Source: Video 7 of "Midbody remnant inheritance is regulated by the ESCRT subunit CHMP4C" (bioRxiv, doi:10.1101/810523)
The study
The midbody is the narrow bridge joining two daughter cells at the end of division. Cutting it (abscission) can leave a midbody remnant, which includes the central Flemming body. In cultured canine kidney epithelial cells (MDCK), the authors study how the remnant relates to the plasma membrane and test what the ESCRT-III subunit CHMP4C does in its fate.

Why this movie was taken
It is the live-imaging companion to counts of remnant-bearing cells after CHMP4C knockdown. Two panels of different cells are shown side by side: left, control (NT, non-targeting siRNA); right, CHMP4C knockdown (4C KD). Both show GFP-tubulin in greyscale, which reports microtubules, including bundles in the bridge, and strongly labels the Flemming body. Recording covers times before and after abscission. Each panel has its own printed clock in minutes, starting at 0, and the two clocks need not agree. Scale bar 10 µm. The frame interval and the microscope used for this movie are not stated.

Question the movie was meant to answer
What happens to the midbody and its remnant over time in control cells and in cells depleted of CHMP4C?

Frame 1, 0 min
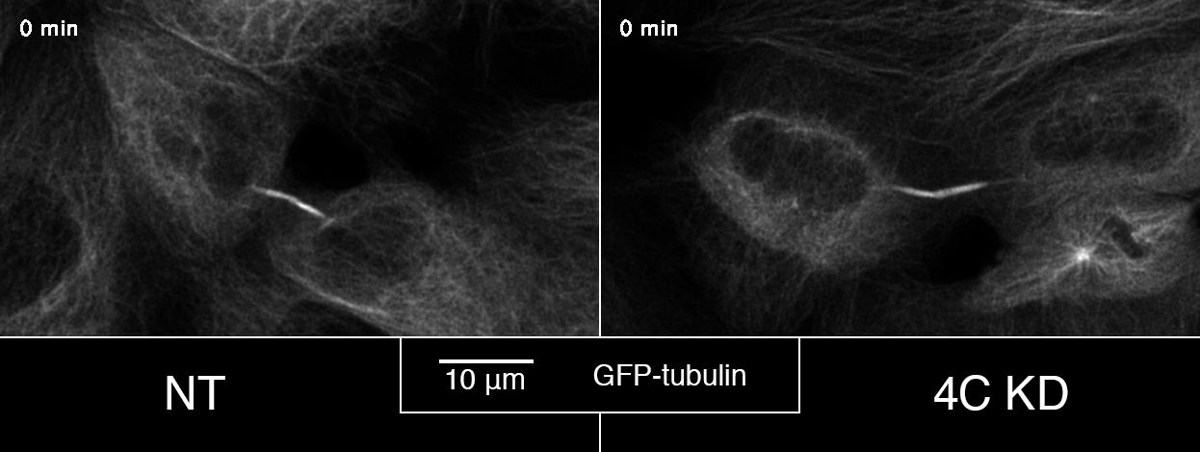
Both pairs of MDCK daughter cells are in late cytokinesis: furrowing is finished, but each pair is still joined by an intercellular bridge. The bridge holds bundled microtubules left from the central spindle. They overlap, antiparallel, at the Flemming body, the dense centre that recruits the abscission machinery. From other work, ESCRT-III filaments assemble beside the Flemming body and constrict the membrane while spastin severs the microtubules. A cut on one side leaves the remnant attached to one daughter; cuts on both sides free it. CHMP4C is an ESCRT-III subunit known in other cells to delay abscission under an Aurora B-dependent checkpoint, so its loss could change when the bridge is cut, or whether a second cut follows.

In both the control and the knockdown, GFP-tubulin runs along the bridge as a bright bundle, roughly 8–11 µm long, with no clear break, so neither arm's microtubules appear to have been severed. Tubulin cannot show whether the membrane is still continuous. The Flemming body does not yet stand out; the bend midway along the knockdown bridge may mark it. The daughters have already rebuilt interphase microtubule networks around their nuclei, so the bridge is the last visible link from mitosis. The knockdown bridge's right arm fades toward a cell with a large interphase nucleus, probably the sister. The cell just below it belongs to another division: it has a bright centrosomal aster on one side of a narrow, microtubule-free chromatin mass and microtubules fanning out on the other, as expected in telophase.

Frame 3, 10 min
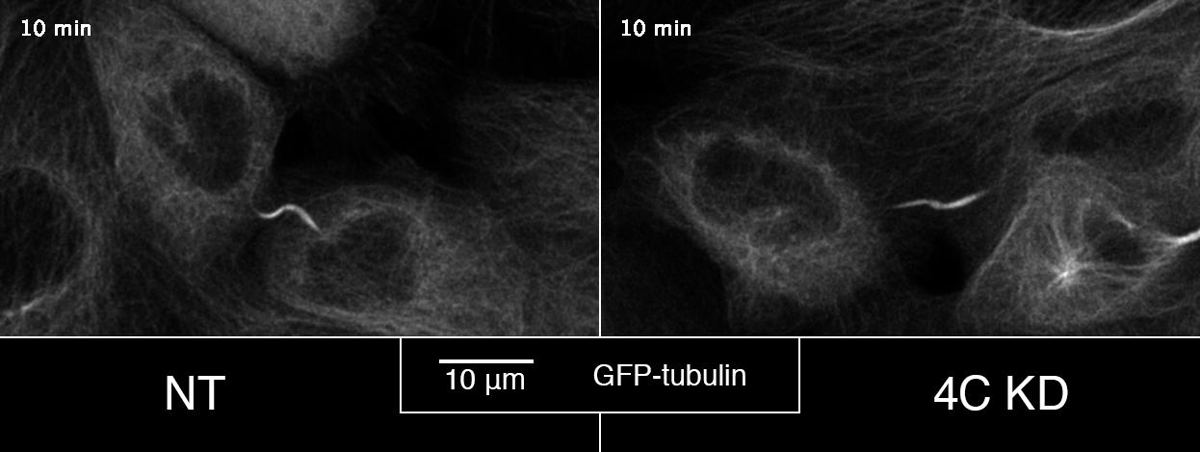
Neither bridge has clearly been cut, but both have lost their taut shape, so the mechanical load on them is changing. In the control, the bundle is nearly straight at 5 min and thrown into an S by 10 min, while its ends draw closer, from about 9 to 7 µm apart. A continuous bundle whose span shortens faster than its length should buckle, so the daughters have probably moved together and slackened the bridge. In HeLa cells, reduced bridge tension favours ESCRT-III assembly and abscission; whether that applies here is a guess.

The CHMP4C-depleted bridge stays near its original span but kinks, thins and dims, and its tapered ends no longer join the daughters' networks clearly. Its arms may be losing microtubules, an expected step before abscission, although a shift out of focus could look similar. No distinct Flemming body or freed remnant is visible, so no difference in remnant fate can be read yet.

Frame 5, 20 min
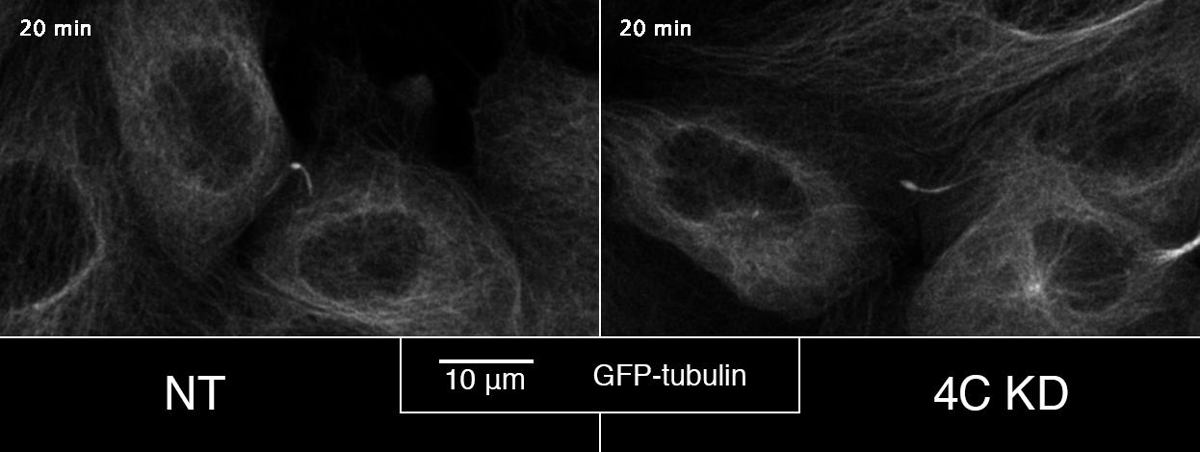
Both bridges are now dismantling their microtubules unevenly, one arm ahead of the other, as expected when abscission begins on one side of the Flemming body. In the CHMP4C-depleted pair, the left daughter's arm is already thin at 15 min and no longer detectable at 20 min. This leaves a bright bulb, probably the Flemming body, with a tail of about 7 µm still running toward the opposite side. A bright spot near the earlier kink at 15 min supports that kink as the Flemming body.

In the control, the slack bundle folds into a hairpin, and a compact Flemming body appears at its apex by 20 min. The arm to the upper daughter fades to a faint strand, while the other arm stays brighter but thinner.

Spastin-mediated severing or depolymerisation probably clears the arms, sparing the densely crosslinked overlap. Tubulin cannot show whether the membrane has been cut, and an arm tilting out of focus would also dim. Neither remnant is clearly free, so the two conditions do not yet differ in fate.

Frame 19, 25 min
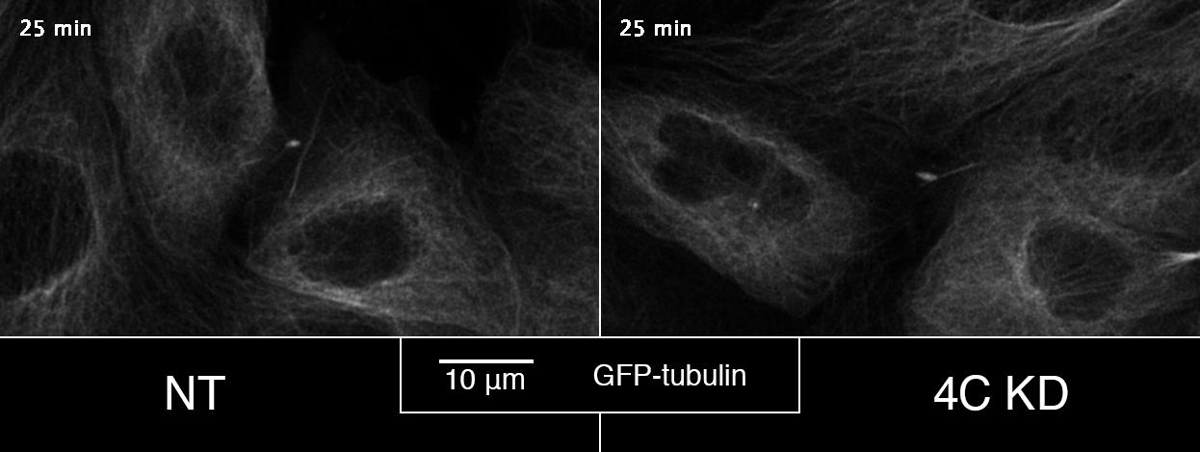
Both bridges have passed the point the authors annotate as abscission, marked at 20 min beside the Flemming body on the upper daughter's side in the control and the left daughter's side in the knockdown. Tubulin reports the lost microtubules, not the membrane cut itself.

In the control, the brighter arm toward the lower daughter no longer visibly joins the Flemming body by 25 min, leaving it compact near the upper daughter. A long filament rises from the lower daughter and passes about 2 µm from it. The filament runs on past the Flemming body, so it probably belongs to her own network, but it could be a displaced piece of the arm, and the second side is not certainly clear yet. A faint strand persists near the upper daughter, so which cell holds the remnant is unclear. The lower daughter meanwhile spreads into the gap.

The CHMP4C-depleted Flemming body keeps a thinner, straighter tail of about 6 µm and shifts about 2 µm toward the right daughter, as expected if only that side still tethers it. The arms thus differ, but one cell each cannot establish a CHMP4C effect, and neither remnant is demonstrably released.

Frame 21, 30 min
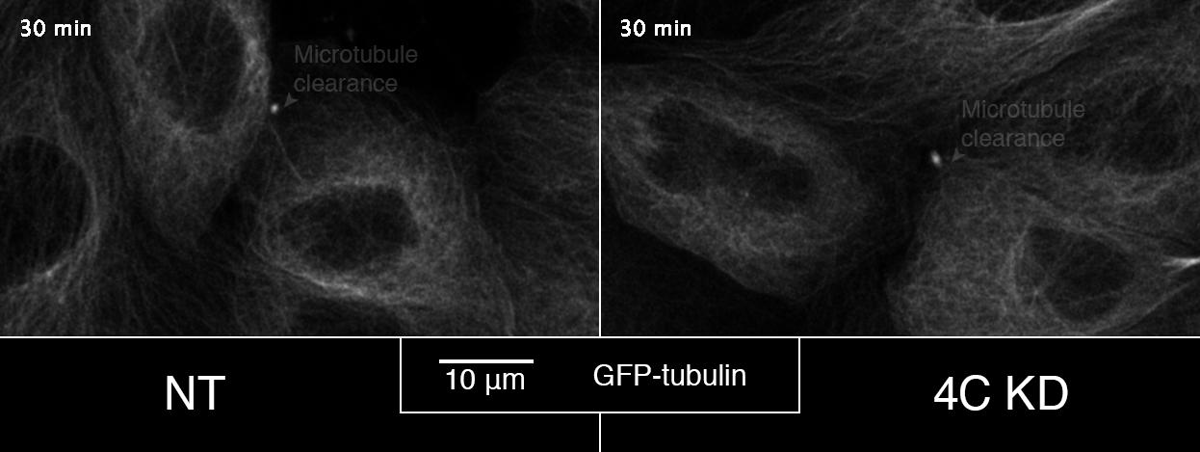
Both midbodies have now lost the last clear microtubule arm that linked the Flemming body to a daughter, leaving a compact remnant. In the CHMP4C-depleted pair, the roughly 6 µm tail toward the right daughter disappears between 25 and 30 min. The remnant now lies where that daughter meets the neighbour that was leaving mitosis at 0 min. This neighbour's nucleus has swollen as it re-forms, a tubulin bundle still extends from its far side, probably toward its own sister, and its spreading edge has reached the remnant. In the control, the Flemming body rounds up and shifts about 4 µm to the upper daughter's edge. That is the side of the first cut, so it may have lost its stiff tether or been carried by the moving cells.

The authors mark microtubule clearance at 30 min in both, 10 min after their abscission mark, so these two cells show no timing difference. The lower control daughter's filament still ends about 1.5 µm short of the remnant.

Spastin-mediated severing and depolymerisation probably remove the arm, while crosslinking protects the overlap. A microtubule-free membrane stalk could remain unseen. In other MDCK work the stalk derives from the uncut arm (PMC7873843), which would leave the control remnant with the lower daughter and the knockdown one with the right daughter. Clearance therefore does not prove a second cut or release.

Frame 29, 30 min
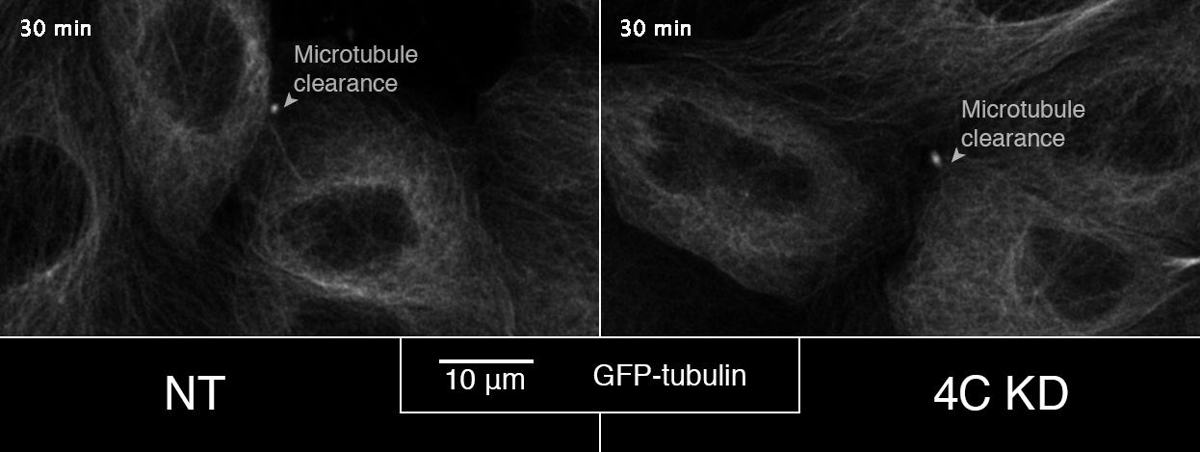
Neither midbody has advanced, because the movie holds the same 30 min time point while the clearance label is shown. The unchanged cells and Flemming bodies therefore say nothing about how stable the remnants are or how firmly they are attached.

The held view does support the earlier reading. In both the control and the CHMP4C-depleted pair, the Flemming body keeps its GFP-tubulin after both flanking arms have lost clearly detectable microtubules, probably because its overlapping microtubules are crosslinked and packed in dense material. The control remnant lies close to the upper daughter's edge, and the knockdown remnant where the right daughter meets the spreading neighbour. Contact and a membrane tether would look alike here, since tubulin does not report membrane. Whether each remnant stays with a daughter or drifts away in later time points will be more telling.

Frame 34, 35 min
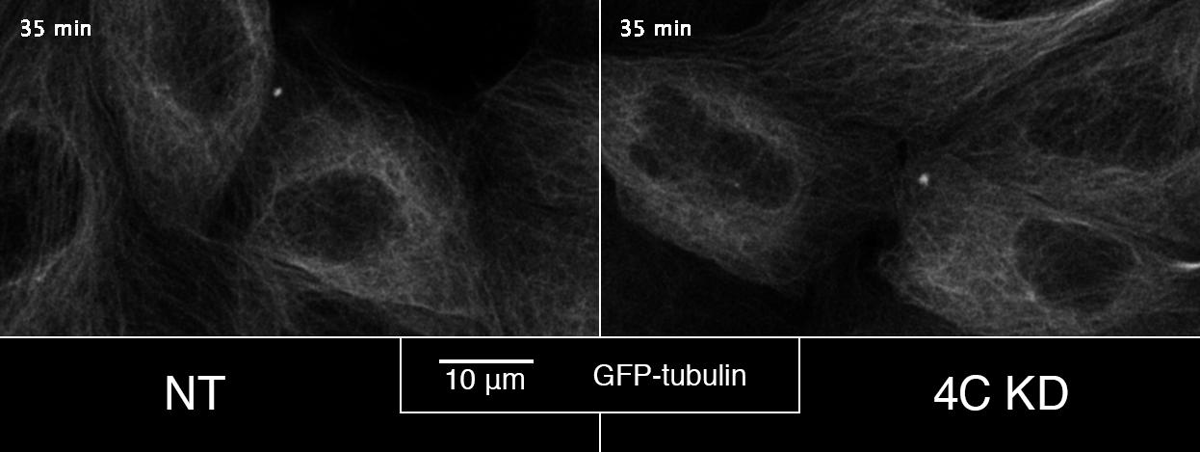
Both remnants persist after microtubule clearance and stay among the cells, so neither daughter pair has visibly shed its Flemming body. Each keeps its GFP-tubulin, probably because the crosslinked overlap resists the depolymerisation that emptied the arms.

In the CHMP4C-depleted field, the neighbour that has just left mitosis spreads across the gap toward the left daughter. The Flemming body shifts about 2.5 µm, mostly along the neighbour's margin, and now lies within the neighbour's outline, while the right daughter stays behind a visible boundary. The neighbour has probably spread beneath the remnant or begun to carry it. Surface contact and engulfment would look alike here, and a thin membrane stalk to the right daughter could still be present. In other MDCK work, remnants ride on the apical surface and later meet the centrosome to promote ciliogenesis (PMC7873843).

The control remnant moves about 2 µm along the upper daughter's flank and now sits slightly off it, as the lower daughter's network expands toward it, so its owner is uncertain. The lower daughter's long filament has gone, whether a residual arm or her own microtubules. No difference in remnant fate is evident yet.

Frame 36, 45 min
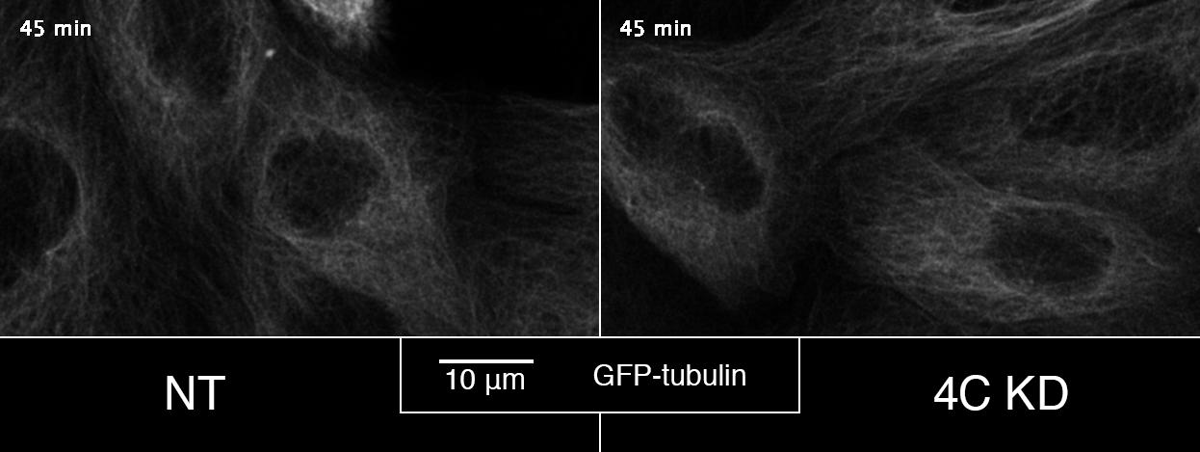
The two remnants now diverge: the control cells still hold theirs, while the CHMP4C-depleted pair's is no longer detectable. The knockdown remnant moves about 5 µm toward the left daughter by 40 min, dimming and ending at the front of the spreading neighbour, then vanishes by 45 min. The neighbour's front advances the same way, so it may push or carry the remnant away from the right daughter, whose nucleus stays well behind. A remnant cut on both sides would be free to slide and detach, so release is a reasonable guess. The left daughter's small, probably centrosomal, spot stays visible, which argues against a general focus loss. However, a remnant riding higher on the apical surface could still leave the focal plane, and engulfment by the neighbour or degradation is not excluded. The neighbour's own tubulin bundle also thins to a faint strand by 40 min and is no longer evident at 45 min, so a second knockdown bridge may be clearing, although its far end lies outside the view.

In the control, the remnant moves about 4 µm along the upper daughter's flank, consistent with cell attachment, probably by residual membrane or adhesion. One pair each cannot establish that CHMP4C promotes retention.

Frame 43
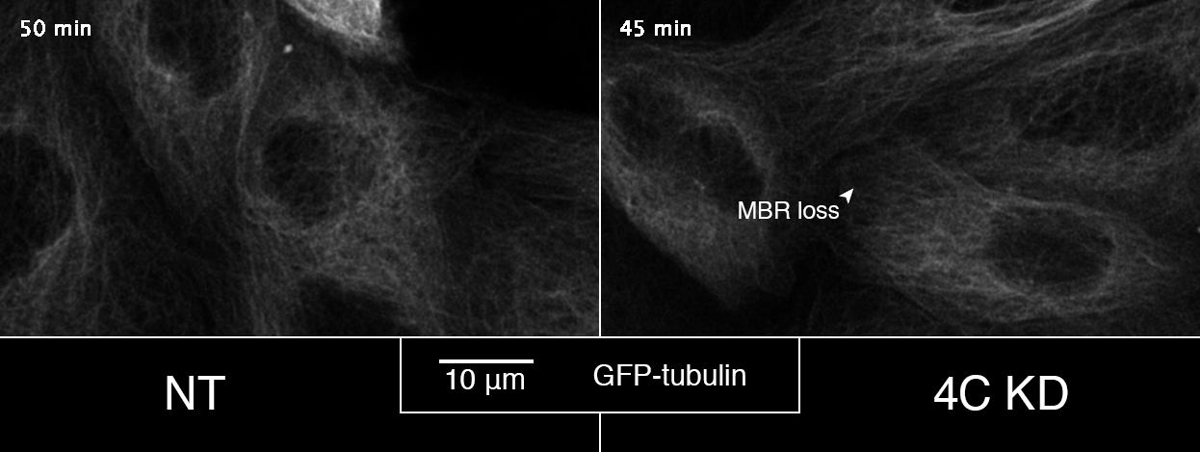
The control cells still hold their midbody remnant at 50 min, 30 min after the marked abscission. The compact Flemming body keeps its GFP-tubulin, as expected of a stable, crosslinked overlap. It moves about 2 µm away from the upper daughter's flank and toward the bright neighbouring cell, while the lower daughter's nuclear region shifts slightly the other way. The remnant is therefore not simply carried along with either cell body. It probably rides on the cell surface, where a membrane stalk or adhesion could hold it yet allow it to slide, but its owner remains unresolved.

The CHMP4C-depleted pair is held at 45 min, so it adds no new evidence. The authors mark remnant loss there, at the front of the spreading neighbour and 25 min after their abscission mark. This agrees with the disappearance noted earlier. A second cut that frees the remnant would explain it, but tubulin alone cannot separate release from uptake, by a daughter or by this neighbour, or from movement out of focus.

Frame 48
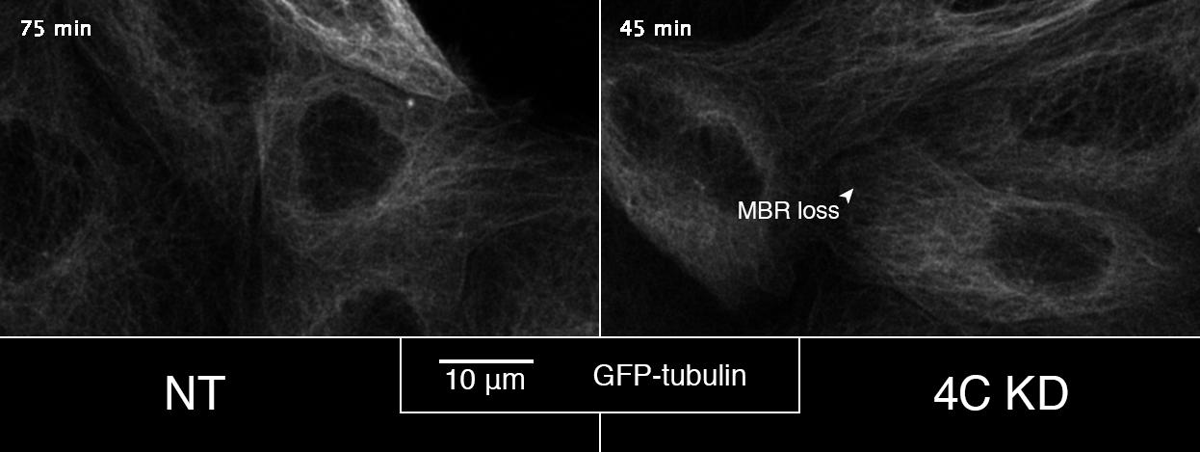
The control remnant stays on the cell layer and keeps its crosslinked tubulin core, still compact and bright 55 min after the marked abscission. It travels about 14 µm away from the upper daughter, slowly at first and then at about 0.8 µm/min, along the lower daughter's margin where she meets the bright neighbour. That neighbour's tip advances roughly 9 µm and the lower daughter's nucleus only about 3 µm in a broadly similar direction. The remnant is therefore probably carried by the moving cell surfaces, with some sliding of its own. The upper daughter is now an unlikely holder; the lower daughter, who kept the uncut arm, or the neighbour looks likelier. In other cells, remnants can adhere to or be engulfed by non-sister cells (PMC7994562), so persistence need not mean an intact membrane stalk.

The CHMP4C-depleted panel remains held at 45 min, so it cannot show whether its remnant reappeared. The contrast in retention rests on one pair each.

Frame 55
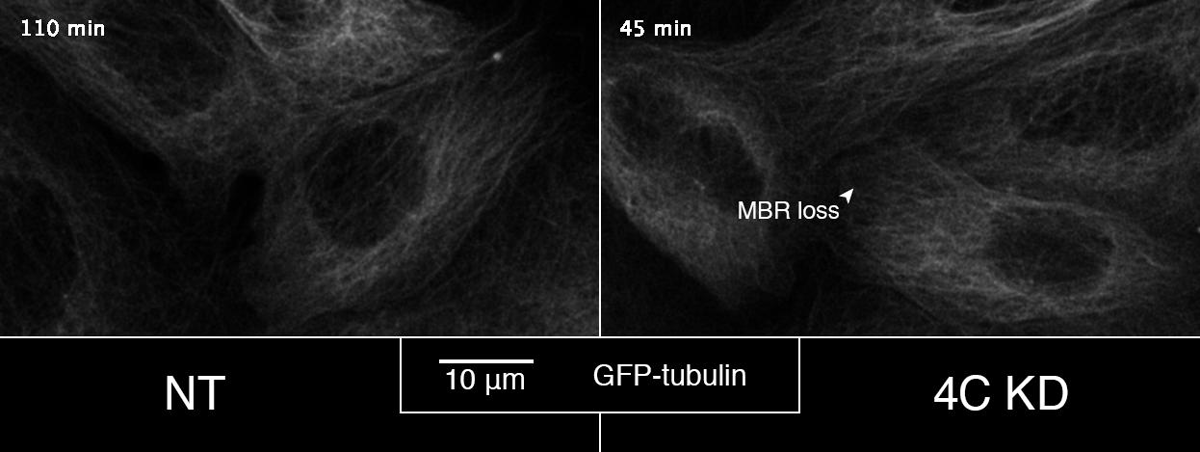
The control pair's layer still holds its remnant 90 min after the marked abscission, and the lower daughter now looks its likeliest carrier. She elongates past the bright neighbour, aligning her microtubules into parallel arrays, while her nucleus shifts about 4 µm roughly at right angles to the remnant's net path and a gap widens behind her. The remnant creeps about 4 µm up to 90 min, then turns and travels roughly 10 µm by 110 min, staying with her extending end. Its distance from the centre of her nuclear region grows from about 9 to 20 µm. Over the same period the neighbour's tip blunts and draws back, which weakens my suggestion that this cell carried it.

The remnant probably rides on her surface, moved by protrusion and membrane or cortical flow, though tubulin cannot exclude an internalised remnant. It has not moved toward the cell centre, where remnants in other MDCK work meet the centrosome before ciliogenesis (PMC7873843). Its compact GFP-tubulin core persists, consistent with protected, crosslinked microtubules. Persistence still does not prove a membrane stalk.

The CHMP4C-depleted panel stays held at 45 min, so it adds no comparison.

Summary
Late in cytokinesis, each pair of MDCK daughters is joined by a bridge of antiparallel microtubules that overlap in the Flemming body. At 0 min both bridges are continuous. By 10 min the control bridge buckles and the CHMP4C-depleted one kinks and thins, so tension or microtubule support is changing. One arm then fades before the other, and the authors mark abscission at 20 min in both. The second arm clears by 30 min, leaving a compact remnant. Spastin-mediated severing and depolymerisation probably empty the arms, while crosslinking protects the overlap.

The fates then diverge. The CHMP4C-depleted remnant shifts toward the left daughter at the front of a spreading neighbour, dims at 40 min and is undetectable at 45 min. That neighbour, in telophase at 0 min, comes from a separate division. The control remnant persists to 110 min, 90 min after marked abscission, where the authors label it inherited. It travels along cell margins and ends near the lower daughter's extended end, so it is probably surface-attached, although tubulin cannot exclude uptake.

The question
The movie answers this partly. In the control, the remnant outlasts microtubule clearance (30 min) and remains at 50 and 110 min. In the CHMP4C-depleted pair, clearance also comes at 30 min, but the remnant is gone by 45 min, where the authors mark its loss. Both take about 10 min from marked abscission to clearance, so the visible difference lies in retention afterwards. This fits a role for CHMP4C in keeping the remnant on the cell by limiting a second cut, the model proposed for MDCK cells in a later review (PMC7873843). However, there is one pair per condition, the knockdown panel stops at 45 min, and tubulin shows neither membrane continuity nor whether loss means release, uptake or leaving focus. The neighbour spreading over the knockdown site could also have displaced or engulfed the remnant.

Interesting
1. The control remnant moves more than 20 µm between 50 and 110 min, partly independently of nearby nuclei, and ends farther from the lower daughter's nucleus. It may slide on a flowing apical surface or change carriers. The movement is clear, but the carrier is uncertain. Mosaic membrane labels and 3D imaging would identify the carrier, and perturbing actin would test the drive.

2. The control Flemming body keeps its GFP-tubulin about 80 min after its arms clear, which suggests unusually stable microtubules. I am confident it persists, but crosslinking is inferred. Photobleaching, nocodazole and PRC1 or MKLP1 imaging would test whether this tubulin is static and crosslinked.

3. The control bridge buckles as the daughters approach, about 10 min before marked abscission. Slackening might permit ESCRT-III assembly, as reported in HeLa cells (PMC9730121), or simply reflect cell movement. The buckling is clear, but cause is a guess from one cell. Stretching the substrate or laser-cutting neighbouring contacts, with CHMP4B and membrane imaged together, would show whether tension sets abscission timing.

